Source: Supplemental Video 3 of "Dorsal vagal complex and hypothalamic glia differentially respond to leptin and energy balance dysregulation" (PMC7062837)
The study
The authors ask whether astrocytes in the dorsal vagal complex of the rat brainstem take part in responses to the hormone leptin, and whether diet and obesity matter, using receptor detection, slice calcium imaging, feeding tests and tissue staining.

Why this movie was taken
It is the representative recording from a male Sprague Dawley rat kept on a 60% high-fat diet; a companion movie shows a chow-fed rat. It is a single view of a live 300 µm slice with a mixed field of neurons and astrocytes in the medial nucleus tractus solitarius (NTS). Both cell types carry the calcium dye Cal-520 (brighter when cytoplasmic calcium rises), shown in false colour; no colour key is given, but blue appears to be low and green to yellow-red higher. The astrocyte dye SR101 is not shown separately, so cell types cannot be told apart here. The protocol is 100 ng/mL leptin in the bath for 30 s; when it arrives is not marked. Confocal images were captured at 1 per second; three minutes are compressed into about 2 s. No scale bar or clock.

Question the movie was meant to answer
Does calcium change in cells of this slice when leptin is applied, and if so in which cells, when and by how much?

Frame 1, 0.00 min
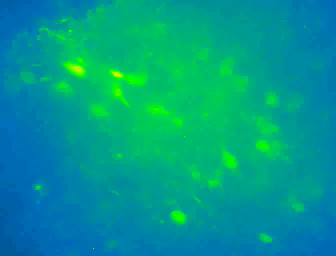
The medial NTS, where vagal signals from the gut first reach the brain, appears to be in a quiet or pre-response state, with neurons and astrocytes intermingled in a living slice. In neurons, calcium typically enters through voltage-gated and glutamate-receptor channels during firing; in astrocytes much of it is released from the endoplasmic reticulum through IP3 receptors, usually over seconds, and can prompt signalling to nearby neurons. Leptin, secreted by fat, reports energy stores and helps restrain feeding, partly through this region. The experiment probes whether a brief leptin pulse raises calcium here after a high-fat diet, which in other work can blunt leptin signalling and make astrocytes reactive.

At this moment a scattered minority of cells carries strong Cal-520 signal: a few elongated somata grouped on one side are brightest, and others, including a tapered soma that seems to extend a short process, are moderate. The hazy signal between them probably comes from fine processes and out-of-focus cells. Cal-520 is a single-wavelength dye, so a bright cell may have high resting calcium, ongoing activity, or simply more dye; only change over time will separate these. Shape alone cannot assign cell type, and this is probably baseline, though leptin's arrival is unmarked.

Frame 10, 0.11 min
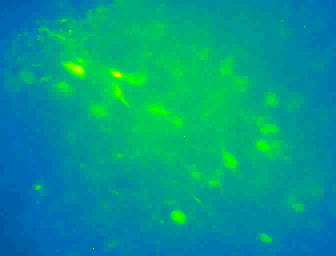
Most of the slice's cells hold their calcium steady over these roughly seven seconds, with one possible exception. The brightest somata and the tapered soma stay at nearly the same Cal-520 level, and no wave crosses the haze of processes between them. On the far side from the brightest group lie two neighbouring somata, one dimmer than the other. From about 6 seconds the dimmer of this pair brightens. It is a faint cell, so the change must be followed before it counts as a calcium rise.

The steadiness elsewhere argues against the brightest somata having been caught at the peak of a brief transient, since pumps in the plasma membrane and endoplasmic reticulum usually clear such a rise within seconds. Heavier dye loading or sustained high resting calcium, as in tonically active or slicing-stressed cells, is more likely. Single action potentials could still slip past one-per-second sampling. Leptin has probably not yet arrived or acted, so this stretch can serve as a provisional baseline.

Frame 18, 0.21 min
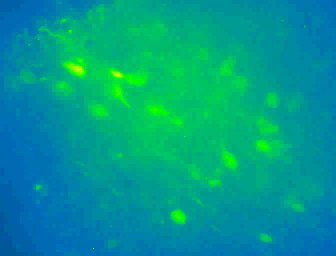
The dimmer of the paired somata shows a small, brief rise in calcium that is nearly over by about 13 seconds, while the other cells stay close to rest. Its Cal-520 signal peaks near 8 seconds and falls most of the way back within about 4 seconds, without spreading to its brighter neighbour. That time course would suit a short burst of firing in a neuron or a small store release in an astrocyte, then clearance by pumps; one weak event cannot tell them apart. It is probably spontaneous, but leptin's arrival is unmarked.

The brightest somata keep their level, which strengthens the case that they differ in dye load or resting calcium, held where leak and entry balance pump extrusion. This quiet says little about leptin. In hypothalamic neurons leptin can act through JAK2 and PI3K to open TRPC channels (PMC8226082), a route that may take many seconds to minutes, and spontaneous astrocyte events in slices are often minutes apart. So leptin may not have arrived, or its response may be slow or weak.

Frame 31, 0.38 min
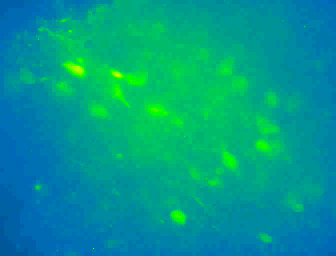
The elongated soma near the middle of the field begins a slow, small calcium rise, the first sustained change among the visible cells. Its Cal-520 core is level until about 17 seconds and then brightens steadily to about 23 seconds. Because it climbs over many frames and not in one field-wide compression refresh, a real change in that cell is likelier than flicker. A drift this slow would fit a gradual increase in firing or a small extra calcium entry that pumping does not quite match; a single action potential or one store release would normally rise faster.

The tapered soma and the faint soma beside the elongated one become slightly dimmer, so the field is not simply brightening. The brightest somata stay level, and no front of signal spreads through the haze. Astrocytes elsewhere can pass calcium waves through gap junctions and released ATP, but nothing of that kind is visible. With one cell changing and leptin's arrival unmarked, the rise could equally be spontaneous.

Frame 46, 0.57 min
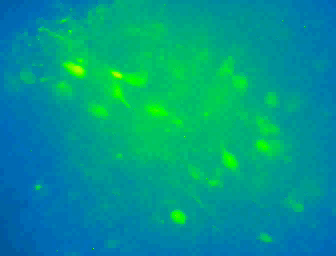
A round soma on the side away from the brightest group is now probably gaining calcium, at about 34 seconds. Its Cal-520 signal edges up at about 26 seconds, holds, and then steps up more clearly at the end. The last step coincides with a field-wide compression refresh, so its exact timing is uncertain, but it is larger than the flicker such refreshes produce in background tissue. A lasting rise would mean that entry or store release has begun to outpace extrusion in that cell.

The elongated mid-field soma eases back slightly without losing all of its earlier gain. The brightest group is nearly level. The two gaining cells are well separated and began at different times, so this does not look like a wave passed from cell to cell.

If leptin has already arrived, it has not produced a response across the slice. In other work, high-fat feeding raises SOCS3, which inhibits JAK2 signalling from the leptin receptor, but without a marked arrival time this sparse activity cannot be read as leptin resistance.

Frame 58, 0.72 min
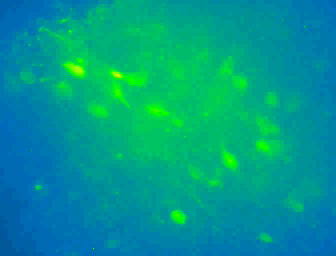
The brighter of the paired somata shows a brief calcium rise early in this interval. Its Cal-520 core brightens within about 2 seconds near 35 seconds and falls part of the way back by about 39 seconds, while the dimmer soma beside it does not change. A fast rise with recovery over a few seconds suits a burst of firing with calcium entry in a neuron, or a short IP3-driven release in an astrocyte. Its neighbour's silence argues against a signal passing between the two.

The round soma flagged earlier keeps its higher level and gains a little more by about 38 seconds, so its calcium rise now looks sustained. The elongated mid-field soma and the spindle-shaped soma are slightly brighter by the end, too little to rank as events. The haze between cells is unchanged.

The slice is therefore no longer wholly quiet at about 43 seconds, but its cells change at different moments and with different time courses. That fits scattered spontaneous activity at least as well as one shared, bath-delivered signal.

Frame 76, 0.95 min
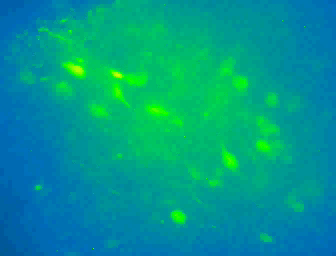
Several separate cells are slowly gaining calcium by about 57 seconds. The elongated mid-field soma is clearly brighter than at 43 seconds, the tapered soma is slightly brighter, and the spindle-shaped soma, across the field from the brightest group, steps up at about 51 seconds and keeps part of that gain. The round soma holds its raised level and then brightens again at the end, starting just before the field-wide compression refresh, so its rise is not only flicker.

Cells this far apart changing over the same ten seconds or so could be receiving a common input, such as leptin reaching the slice or shared synaptic drive, but they could also be independently active. The staggered steps and the unmarked arrival do not decide.

Cal-520 binds calcium with a Kd of about 320 nM, above typical resting levels, so strong store release or sustained firing should brighten a soma well. These gradual gains suggest modest changes in the balance of supply and extrusion. The brightest soma stays level, and no wave crosses the haze.

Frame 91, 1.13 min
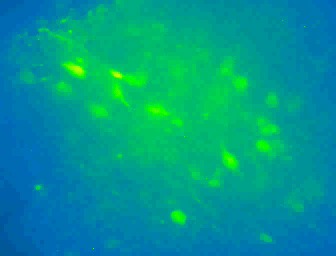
The spindle-shaped cell takes a further step up in calcium, and the brighter of the paired somata close by fires off a second brief rise at nearly the same time. The spindle's Cal-520 core brightens between about 57 and 59 seconds, holds until about 65 seconds and then eases. The paired soma peaks at about 60 seconds and is back near its starting level by about 63 seconds. The closeness in time could mean a shared synaptic input, but one coincidence is weak evidence. A sustained rise in one cell and a brief one in the other also means they handle calcium, or are being driven, differently.

The round soma and the elongated mid-field soma keep their raised levels without climbing. The dimmer paired soma looks brighter only in the final refresh, so it does not yet count.

A few faint somata at the margin grow dimmer, so slow bleaching, dye loss or a slight focus change may be at work there and could hide small rises in weakly loaded cells. Leptin could also act without raising calcium, since JAK2–STAT3 signalling to the nucleus does not require it.

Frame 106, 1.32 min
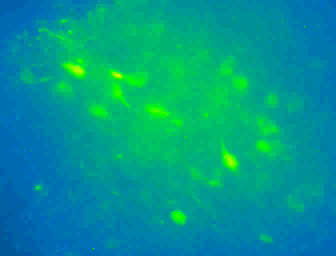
The spindle-shaped cell now shows an abrupt, clear calcium rise. Its Cal-520 signal is level until about 77 seconds and reaches a peak by about 78 seconds, in the soma and in its thin process, which stands out further. The jump begins a frame or two before the field-wide compression refresh, so it is a real event and not a by-product of redrawing. The elongated mid-field soma and the brightest group stay level.

A rise this fast, in soma and process together, suits a burst of firing with calcium entry through voltage-gated channels, which would make the cell a neuron. IP3-driven store release in an astrocyte is usually slower to rise but cannot be excluded at about one frame per second, and the process alone does not identify the cell type.

Leptin could be the trigger, but spontaneous activity would look the same. The dimmer paired soma loses some of its recent brightening, so that has not yet become a sustained rise.

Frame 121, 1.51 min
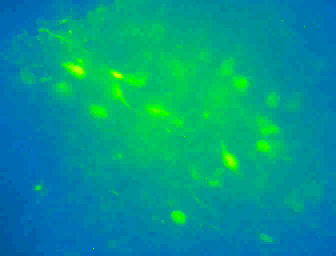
The spindle-shaped cell clears part of its new calcium load but does not return to its earlier level. Its Cal-520 signal falls by a little under half of the abrupt rise within about 4 seconds, to about 82 seconds, then levels off and is slightly brighter again by 90 seconds. A fast partial decay onto a raised plateau is what extrusion would give if a burst of entry or release were followed by continued, weaker supply, such as ongoing firing or store-operated entry.

Other cells join in. The round soma gains more calcium from about 81 seconds and stays brighter. An oval soma near the tapered one, on the side of the brightest group, brightens from about 88 seconds. The brighter of the paired somata has another brief, small rise at about 89–90 seconds, and the dimmer one is brighter in the final refresh. The elongated mid-field soma and the brightest soma stay level.

Several scattered cells are therefore more active than at the start. Leptin, shared synaptic drive or coincident spontaneous events could each do this, and no wave links them.

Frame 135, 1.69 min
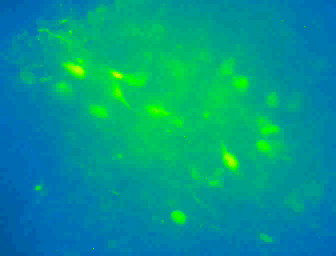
Calcium in the spindle-shaped cell surges a second time. Its Cal-520 signal drifts down until about 95 seconds, brightens through the core from about 97 to 100 seconds, and stays higher to the end at about 101 seconds. The rise falls between compression refreshes, so it is real.

A second increase on a raised level means entry or store release is again outpacing extrusion. Renewed firing in a neuron or repeated IP3-driven release in an astrocyte could do this, and a slowly building leptin effect is possible but untested without its arrival time.

The dimmer of the paired somata, close to the spindle-shaped cell, brightens clearly at about 99 seconds, within a second or two of the spindle's surge. Such close timing suits a common synaptic input to both cells better than slow diffusion of a signal between them, though a chance coincidence remains possible. Because this soma has brightened and faded before, persistence will matter. The round soma and the oval soma keep raised levels, the elongated mid-field soma is level, and no wave crosses the haze.

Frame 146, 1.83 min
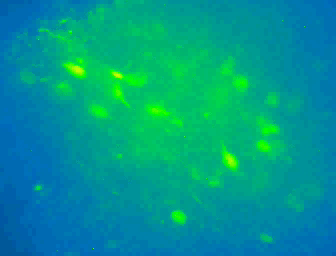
The spindle-shaped cell has stopped gaining calcium and eases slightly, but stays well above its first-minute level through about 109 seconds. Its Cal-520 core is somewhat softer than at 101 seconds, as after its first surge, and its process remains visible without lengthening. Extrusion is probably removing part of the latest load while continued entry or store release keeps the level high.

Calcium has been raised for about 30 seconds since the abrupt rise. Repeated firing in a neuron, or store release prolonged by store-operated entry in an astrocyte, could do this. A slow leptin-driven depolarisation is also possible, but nothing here tests it.

The dimmer of the paired somata keeps its recent gain nearly unchanged, so it is now a credible second cell with a sustained rise in this neighbourhood. The brighter one shows another small rise near 108 seconds. The round and oval somata hold their raised levels. The tapered soma, the elongated mid-field soma and the brightest group are level, so the changes remain confined to particular cells.

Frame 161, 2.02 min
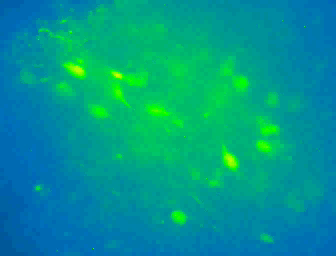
Three neighbouring cells raise their calcium within a few seconds of one another. The dimmer of the paired somata climbs from about 115 to 118 seconds and keeps the gain. The brighter one jumps at about 117 seconds and has partly recovered by 121. The spindle-shaped cell, which had dipped to about 116 seconds, climbs again to about 121 seconds, slightly above its level at 100 seconds. The changes run across several frames, so they are not compression flicker.

Closely timed rises in cells a short distance apart suggest shared synaptic drive or a local release of transmitter or ATP. In NTS neurons bearing leptin receptors, other work found that leptin strengthens vagal input through NMDA receptors (PMC11381032), so a leptin-enhanced shared input is one possibility, but coincident spontaneous activity would look similar.

The spindle's calcium has now been raised for about 40 seconds, longer than the 30-second leptin pulse. That does not exclude leptin, because washout is gradual and receptor signalling can outlast the ligand. The round and oval somata stay raised, and the elongated mid-field soma is level.

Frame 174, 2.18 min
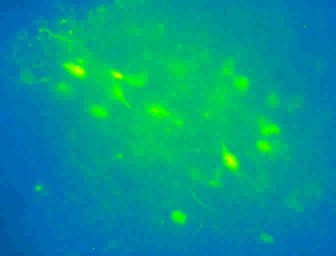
The spindle-shaped cell and the paired somata close by hold their raised calcium to about 131 seconds. The spindle's Cal-520 core is level, and the dimmer paired soma, if anything, gains slightly. The brighter one keeps most of the gain from its recent jump and does not return to its first-minute level. Supply and extrusion are therefore roughly matched at a higher set point in all three.

The spindle's calcium has been up for about 50 seconds, reached through repeated surges with partial recovery between them. Recovery after the earlier surges shows that its pumps still work, which argues mildly against rapid overload in a dying cell, but not against slow stress. A single spike burst or one IP3-driven release would probably have been cleared by now.

The round soma and the oval soma also stay above their early levels. The tapered soma begins to look dimmer. The sustained gains are shared by a handful of cells and not by the slice as a whole, and whether leptin caused any of them cannot be told from this recording.

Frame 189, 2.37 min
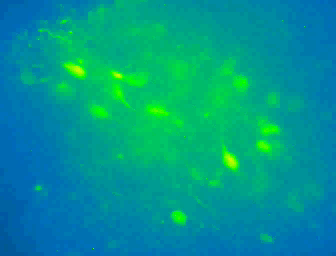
The spindle-shaped cell keeps its calcium raised to about 142 seconds, with a slight further gain late in the interval. The elevation has now lasted about a minute. Continued entry or repeated store release therefore still fits better than one discharge, and the upward drift leaves slow calcium loading of a stressed cell open, alongside sustained firing or a delayed leptin effect.

The paired somata and the oval soma keep their gains, so the spindle-shaped cell is not alone. The round soma, by contrast, begins to ease from its highest level while staying far above its start, so its supply may be weakening as extrusion continues.

In the brightest group the large soma is level, but the small bright soma and the tapered soma beside it grow dimmer. Falling calcium in two less active cells is possible, and leptin hyperpolarises some neurons elsewhere, but a slight change of focus or bleaching in that part of the slice is at least as likely. Rising and falling signals side by side make a uniform change in illumination an unlikely cause.

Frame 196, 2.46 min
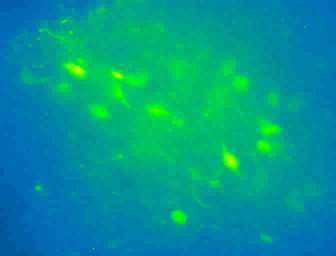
The spindle-shaped cell still holds its calcium far above its first-minute level at about 148 seconds, but the slight further gain suggested in the last note has not continued. Its Cal-520 core is marginally softer by the end, as is the brighter of the paired somata. Both changes are small and arrive as the whole field is redrawn, so compression may explain them as well as calcium clearance.

The dimmer of the paired somata does the opposite and gains a little more. That strengthens it as a second cell with a long-lasting calcium rise, now nearly 50 seconds after its clear step up. Two neighbouring cells with raised calcium for this long could share a persistent input, or could each be slowly loading with calcium after slicing.

The faint neighbour of the mid-field soma is visible again, in keeping with flicker in that weak cell. The large bright soma and the round and oval somata are nearly steady. Activity remains limited to a few cells, with nothing that ties it to leptin's arrival.

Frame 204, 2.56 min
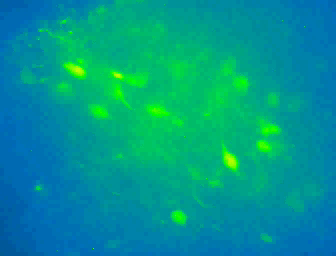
The spindle-shaped cell still holds its calcium raised at about 154 seconds, some 75 seconds after its abrupt rise. Its Cal-520 core brightens slightly from about 150 seconds, which undoes the softening in the last note, so that was probably not the start of calcium clearance. The change is too small to count as another surge.

Cal-520 itself binds calcium and can slow a decay, but such buffering would probably not by itself hold a single discharge up for over a minute. Continuing supply, through sustained firing, prolonged store release with store-operated entry, or a leak in a stressed cell, remains the better explanation.

The paired somata nearby also keep their raised calcium, the brighter one recovering its last small loss, and the oval soma near the tapered one gains slightly. The round soma goes on easing. These cells no longer move in step, so any input they share is not driving them all alike, and a link to leptin remains untested.

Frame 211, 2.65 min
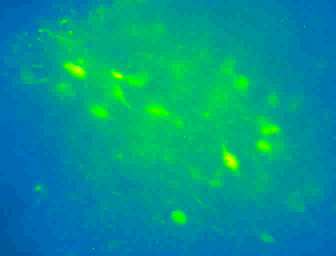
The spindle-shaped cell still holds its calcium raised at about 159 seconds, roughly 80 seconds after its abrupt rise, and creeps upward. Its core, only moderate at the start, is now at least as bright as the brightest somata in the field. Supply is therefore still slightly ahead of extrusion, with no sign of recovery.

The dimmer of the paired somata and the oval soma near the tapered one also gain slowly, and the brighter paired soma keeps its raised level. Slow parallel gains in separate cells could reflect a lasting rise in excitatory drive, but gradual calcium loading in cells stressed by slicing would look the same.

The quiet of the other somata is harder to interpret. No stimulus known to raise calcium, such as ATP or glutamate, is identified in this recording, so cells that could respond but were not driven by leptin cannot be separated from cells too damaged or poorly loaded to report a rise. In a comparable hindbrain-slice study, a glutamate challenge was used to check viability (PMC6087883).

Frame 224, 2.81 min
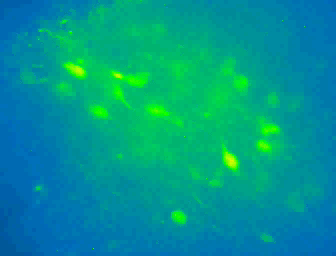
A new cell raises its calcium: the broad, paler soma touching the small bright one near the brightest group. Its Cal-520 signal is level until about 163 seconds, climbs through the whole soma within about 2 seconds, and stays high to about 168 seconds. The rise falls between field-wide compression refreshes and far exceeds flicker, so it is a real event. The speed suits a burst of firing with calcium entry in a neuron, although store release in an astrocyte cannot be excluded.

The small bright soma touching it stays level, so there is no sign of calcium passing between them; the two may simply overlap in depth. The spindle-shaped cell and the paired somata do not jump at the same moment, which makes a field-wide input an unlikely trigger for this event.

The spindle-shaped cell creeps a little higher, some 90 seconds after its abrupt rise, and the paired and oval somata stay raised. So late and isolated an event could be spontaneous or a delayed leptin response.

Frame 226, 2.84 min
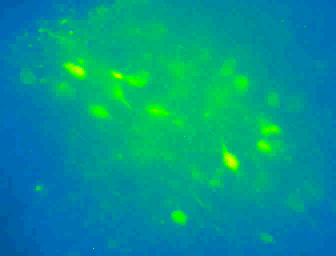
The broad, paler soma beside the small bright one has begun to clear its calcium. Its Cal-520 signal, which peaked a few seconds ago, is already lower at about 170 seconds, as expected if a brief burst of entry or release has ended and pumps are restoring the balance. The fall coincides partly with a field-wide compression refresh, so its exact rate is uncertain.

The spindle-shaped cell keeps its raised signal in both soma and process, some 90 seconds after its abrupt rise. The contrast between the two cells is informative: the dye can report recovery within seconds, so the spindle's long elevation is not simply slow dye kinetics but probably reflects continuing calcium supply.

The paired somata and the oval soma also stay above their early levels. With the recording nearly over, a handful of the more than a dozen visible somata have gained calcium. Delayed leptin effects, spontaneous activity and slow stress cannot be separated without cell identity or leptin's arrival time, and the effect of the high-fat diet cannot be judged from this slice alone.

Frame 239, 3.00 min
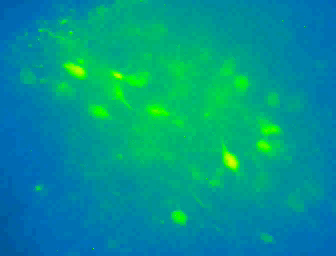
The spindle-shaped cell ends the recording with its calcium still raised, about 100 seconds after its abrupt rise and at about its highest level, as the brightest core in the field. Its Cal-520 signal stays level in soma and process through these last ten seconds, so supply roughly matches extrusion. Because the recording stops before any recovery, sustained activity cannot be told from a lasting calcium leak in a stressed cell.

The broad, paler soma completes most of its recovery by about 174 seconds and settles only slightly above where it began. Its whole event lasted about 10 seconds, a transient that ended by clearance, unlike the spindle's.

The paired somata, the oval soma and the round soma all finish above their starting levels, while the tapered soma and several marginal somata finish dimmer. Over three minutes, then, this high-fat-diet slice shows several sustained, staggered rises and a few brief ones, but no spreading wave and no response common to most cells. Linking these to leptin needs its arrival time, SR101 identification and a positive control.

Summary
In the medial NTS, neurons and astrocytes share vagal signals from the gut, and leptin can adjust their activity. Cytoplasmic calcium rises when channel entry or store release outpaces pumping, and Cal-520 reports that balance.

A handful of somata gained calcium, at different times. The elongated mid-field soma crept up from about 17 seconds and levelled off near 57. The round soma climbed in steps from about 25 to 100 seconds, then eased. The spindle-shaped cell edged up from about 51 seconds, jumped at 77–78 seconds, partly recovered, surged again at 97–100 and 117–121 seconds, and ended as the brightest core in the field. The dimmer of two paired somata nearby rose at about 99 and 115–118 seconds and stayed up. The brighter one added brief rises near 35, 60, 90 and 117 seconds to a slow gain. An oval soma near the brightest group rose from about 88 seconds. A broad soma there had one transient, about 163–174 seconds. The tapered and small bright somata and several marginal somata faded, while the brightest soma stayed almost level. No wave crossed the slice.

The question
Calcium does change: six of the more than twenty visible somata show lasting gains, and one a clear transient. The spindle-shaped cell changes most. Without a colour key or raw traces, size cannot be given as ΔF/F.

Cause is not shown. Leptin's arrival is unmarked; in a comparable hindbrain-slice setup, switching the perfusate took 45 seconds (PMC6087883). Two cells began rising before a minute, so not every gain need be leptin's. In the chow-fed companion movie, at least six somata and the haze between them begin rising nearly together at about 74–80 seconds if it also spans three minutes. The spindle's jump falls in that window, but this slice shows no such common onset. That would fit weaker or less synchronous responsiveness after a high-fat diet, but one slice each cannot establish it. Without SR101, responders cannot be called neurons or astrocytes. Times assume three minutes; at one frame per second, 240 frames would last four.

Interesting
First, the spindle-shaped cell's elevation, about 100 seconds, outlasts the 30-second pulse and is built from surges with partial recovery. That favours repeated firing or release with continued entry over one discharge, though slow injury remains possible. I am confident of the rise, not its cause. Patch clamp with tetrodotoxin or store-operated channel blockers would separate these.

Second, the spindle-shaped cell and paired somata rise within a few seconds of one another near 60, 99 and 117 seconds. They may share synaptic input, which leptin can strengthen through NMDA receptors in NTS neurons (PMC11381032). Confidence is moderate for the timing and low for the mechanism. Synaptic and NMDA-receptor blockers would test it.

Third, some somata dim while others brighten. In-plane drift is negligible, but bleaching or a focus change could explain the fading as well as falling calcium in inhibited cells. Z-stacks, a calcium-insensitive dye and vehicle controls would decide.

